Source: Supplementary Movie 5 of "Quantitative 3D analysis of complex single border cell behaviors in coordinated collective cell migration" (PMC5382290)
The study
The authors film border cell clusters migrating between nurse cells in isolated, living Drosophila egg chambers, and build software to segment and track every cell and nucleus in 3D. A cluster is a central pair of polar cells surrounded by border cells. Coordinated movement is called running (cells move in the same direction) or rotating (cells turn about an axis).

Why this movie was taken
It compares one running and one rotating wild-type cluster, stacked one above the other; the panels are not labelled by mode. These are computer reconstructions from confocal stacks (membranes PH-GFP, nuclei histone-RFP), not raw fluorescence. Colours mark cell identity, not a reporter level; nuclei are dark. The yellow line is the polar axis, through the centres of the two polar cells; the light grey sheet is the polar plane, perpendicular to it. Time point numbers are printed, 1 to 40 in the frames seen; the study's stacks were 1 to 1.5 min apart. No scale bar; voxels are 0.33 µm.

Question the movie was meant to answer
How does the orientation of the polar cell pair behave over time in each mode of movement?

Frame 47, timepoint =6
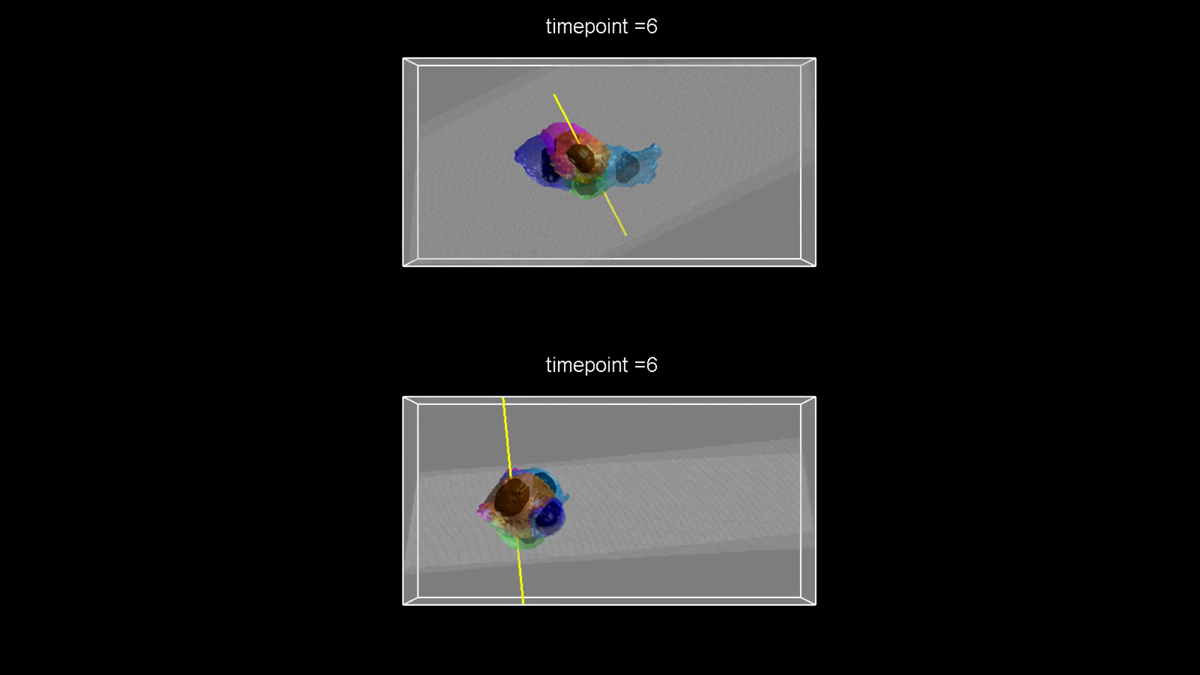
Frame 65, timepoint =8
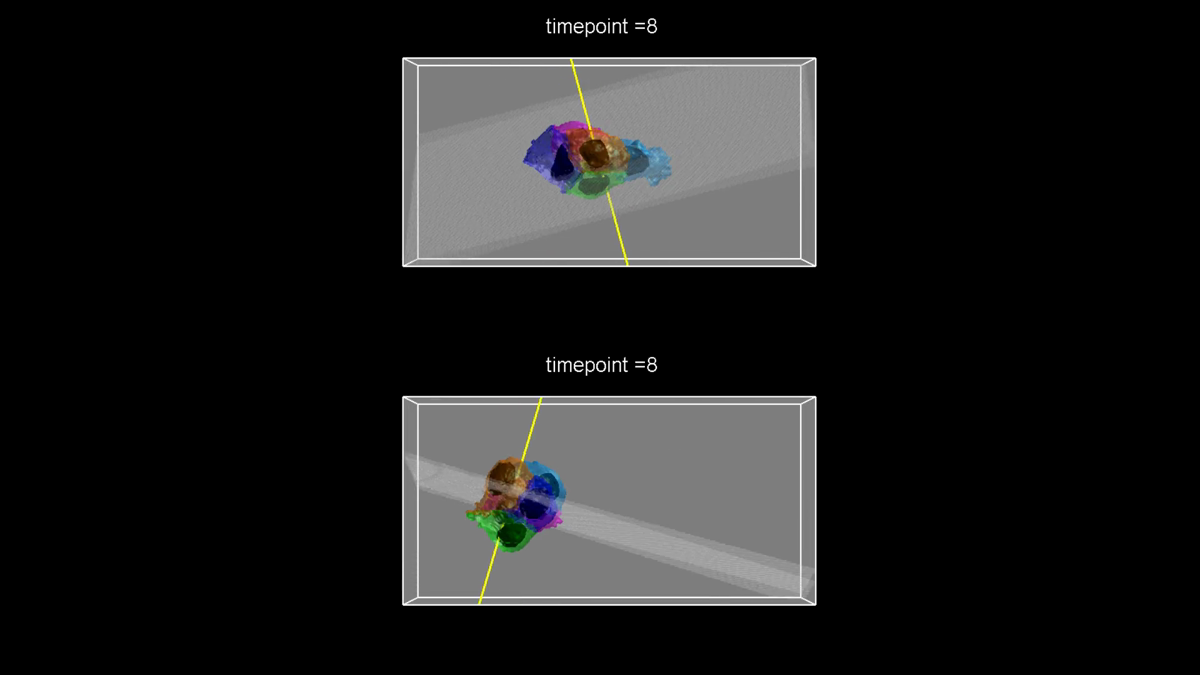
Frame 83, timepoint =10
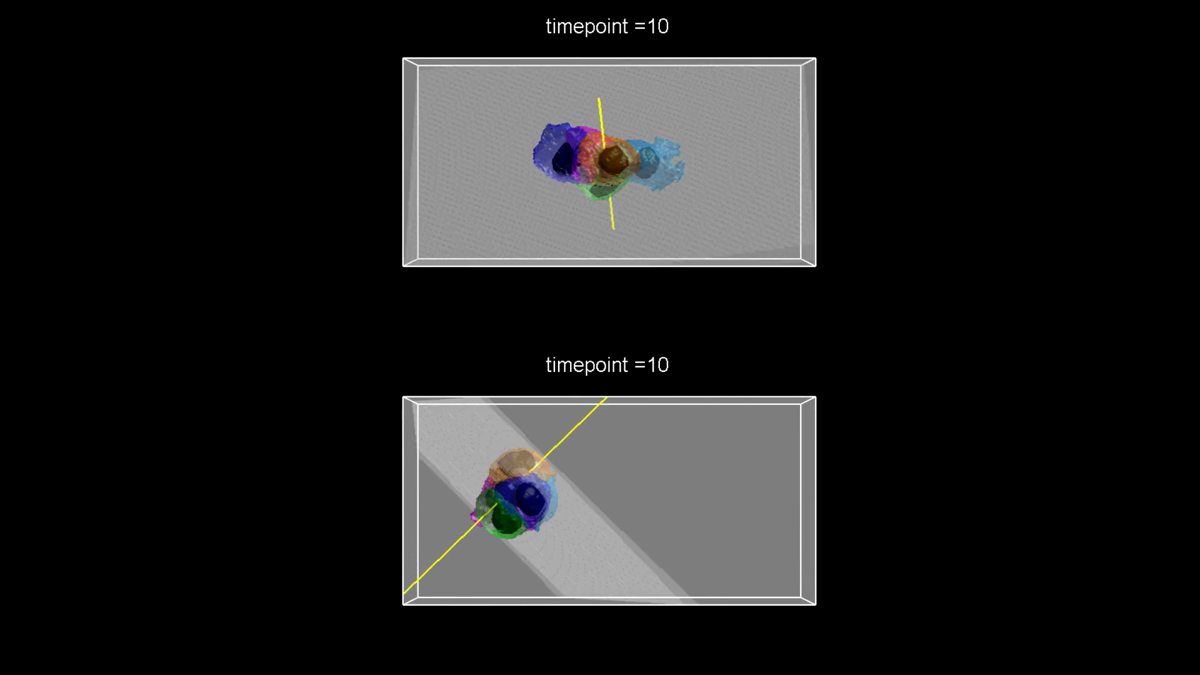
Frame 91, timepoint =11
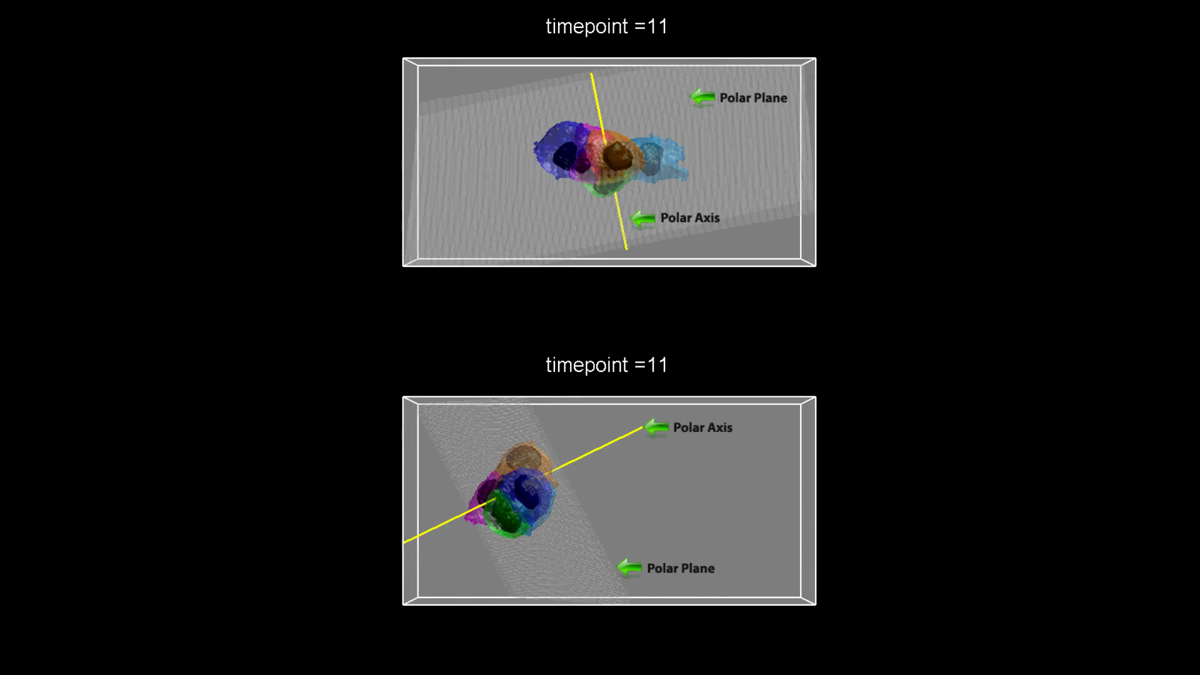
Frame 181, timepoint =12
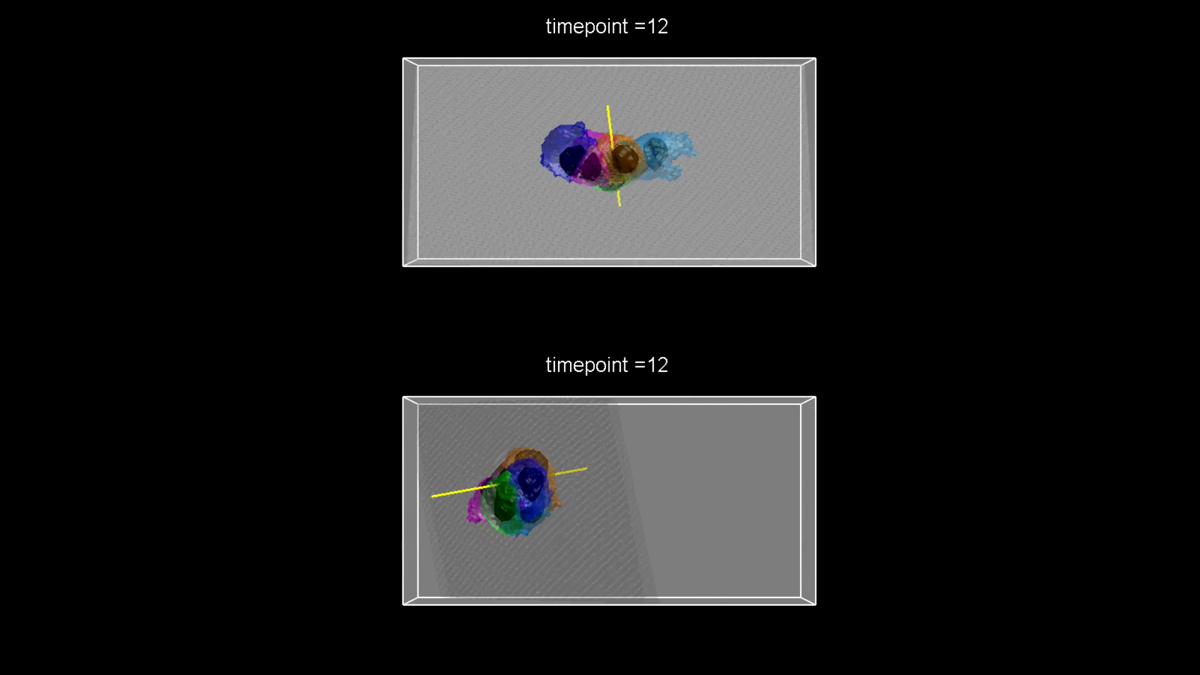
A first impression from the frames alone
Rotation reverses its in-view sense, and forward travel starts around the reversal. Seen: from about timepoints 6 to 16 the polar axis turns clockwise in this view, from near vertical through about 25 deg at 11 to the opposite slant at 14. The shell turns with it: the lower cell goes to the rear and then the top, and the upper cell goes to the front. From about 22 to 38 both turn counterclockwise: the front cell goes to the top, the lower cells rise to the front, and the rear cell descends. Between these phases the axis is near end-on and the near face rolls upward. The cluster barely moves in the first phase and makes most of its advance in the second. The notes describe changing rotation axes but not a reversal of sense. Inference: rotation is not one persistent chiral state. A new traction pattern or a nurse-cell junction may reset the torque, and only some rotation directions may be compatible with advance.

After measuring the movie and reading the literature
Rolling cell cluster's spin axis tilts, not reverses
In one rotating group of border cells that seems to switch from clockwise to counterclockwise on screen, 3D reconstruction shows the same roll about the travel direction before and after the switch, with the spin axis tilted by about 70 degrees and the roll fading late, and forward travel begins a few time points before the apparent switch.

What is missing comes first. This is one cluster; no second rotating cluster could be measured in 3D, nurse cells are not drawn, and there is no fixed landmark. The claim is limited to this cluster up to about time point 33.

The first reader saw the rotating cluster turn clockwise, pass end-on, then turn counterclockwise, and inferred a reversal that might release forward travel. The in-view description is largely right. The inference is not supported.

Supplementary Movie 4 shows the same cluster with a second, oblique view. Both views draw the same box, so I calibrated both cameras and recovered the polar axis and visible cells in 3D.

On screen the polar axis turns about 180 degrees clockwise over time points 6-17 and counterclockwise after 26. In 3D, the line-of-sight component is clockwise in 10 of 11 steps at 6-17 but in only 4 of 16 at 22-38. The main rotation, a roll about the direction of travel, does not follow it: it has one sign in 10 of 11 steps at 6-17 and in 9 of 9 at 24-33. With the poorly seen interval 17-24 left out, the mean axis tilts 73 degrees (49-106). A synthetic true reversal, seen with the same gaps and assumed noise, reads 172 (155-179), and the running cluster shows no consistent roll (20 of 39 steps).

Evidence against: at 33-40 the roll is not resolved (5 of 7 steps, interval spanning zero), and the weak rotation left points about 113 degrees from the early axis. About a fifth of bootstraps exceed 90 degrees. Late line-of-sight turning is only about 4 degrees per step against errors of 5-10.

Advance does not wait for the flip. Centroid motion breaks at 15.25 (14.25-16.25), and the flip falls at 17-19. The front edge moves earlier (11.5), the rear later (24.25). Speed and line-of-sight spin correlate over the whole movie (rho 0.41, p 0.01) but not after advance starts (rho 0.03). With one transition, no cause can be assigned.

The paper shows this cluster in Fig. 3g and, by matching times, Fig. 6c, where arrows mark its rotating direction in the first phase only. Its plots use magnitudes or an angle to protrusions, and axis direction over time is not followed. Reorienting rotation axes are known in spheroids (PMC10039078). What is left is a modest case: one border cluster whose spin axis tilts and slows around the start of advance.

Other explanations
1. True reversal of torque or chirality (about 8%). For: z flips with CIs excluding zero in the joint fit; y also changes sign late; t33-40 vector is about 113 deg from the early one. Against: tilt 73 deg (49-106), at most 0.1% of bootstraps above 135 deg, synthetic reversal reads 155-179.
2. Advance needs a certain rotation sense (about 5%). For: speed against z over all 39 steps, rho 0.41, p 0.01. Against: for t>=15 rho 0.03, p 0.89; advance begins while in-view turning is mostly clockwise. n=1 transition.
3. Reset at a nurse-cell junction: not testable, nurse cells are not drawn in Movies 4 or 5; it could explain a tilt as well as a reversal.
4. Tracking, reconstruction or end-on geometry artefact (about 7%). For: t17-24 has the poorest data. Against: results stand with t17-24 left out; cell colours look continuous.
5. Movement of the whole egg chamber: not excluded, no landmark; 10-30 deg per step is implausible.

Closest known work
Nearest: PMC10039078 (opened by passages), rotating spherical tissues, states that the rotation axis is commonly stable but undergoes random reorientations. Same: coherent 3D rotation with axis reorientation. Differs: spheroids, not a border cell cluster moving between nurse cells. Left as new: one border cluster in which axis tilt and slowing accompany the start of advance.
PMC5382290 (source, opened by passages): same cluster, rotating and running modes, 3D rotation vector; axis direction over time not followed.
PMC13128136 (opened, word search only, no match for rotat/tumbl/spin): border cell phase-field model.
PMC9943890 and PMC8129793 (abstracts only): rotating flat colonies; tumbling border cell cluster after loss of nonstop.
Six searches found no report of rotation-sense reversal in border cells. Older classic live-imaging papers did not appear in the search and were not read.

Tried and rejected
Direct intersection of the two view planes for the polar line: near-degenerate at t9-10 and t36-40, replaced by a fit using line ends on the box. Colour-region centroids alone: occlusion bias, large residuals t17-22; replaced by nuclei where visible plus polar axis. The summed cells-only roll (-472 deg) is inflated by one poor -100 deg step. Speed against spin magnitude: rho -0.29, p 0.07, not convincing; speed against roll: rho 0.07, p 0.66. My first wording, that the roll keeps its sense through the whole movie, was dropped: t33-40 does not show it. Movie 6 as an independent repeat: viewed only.

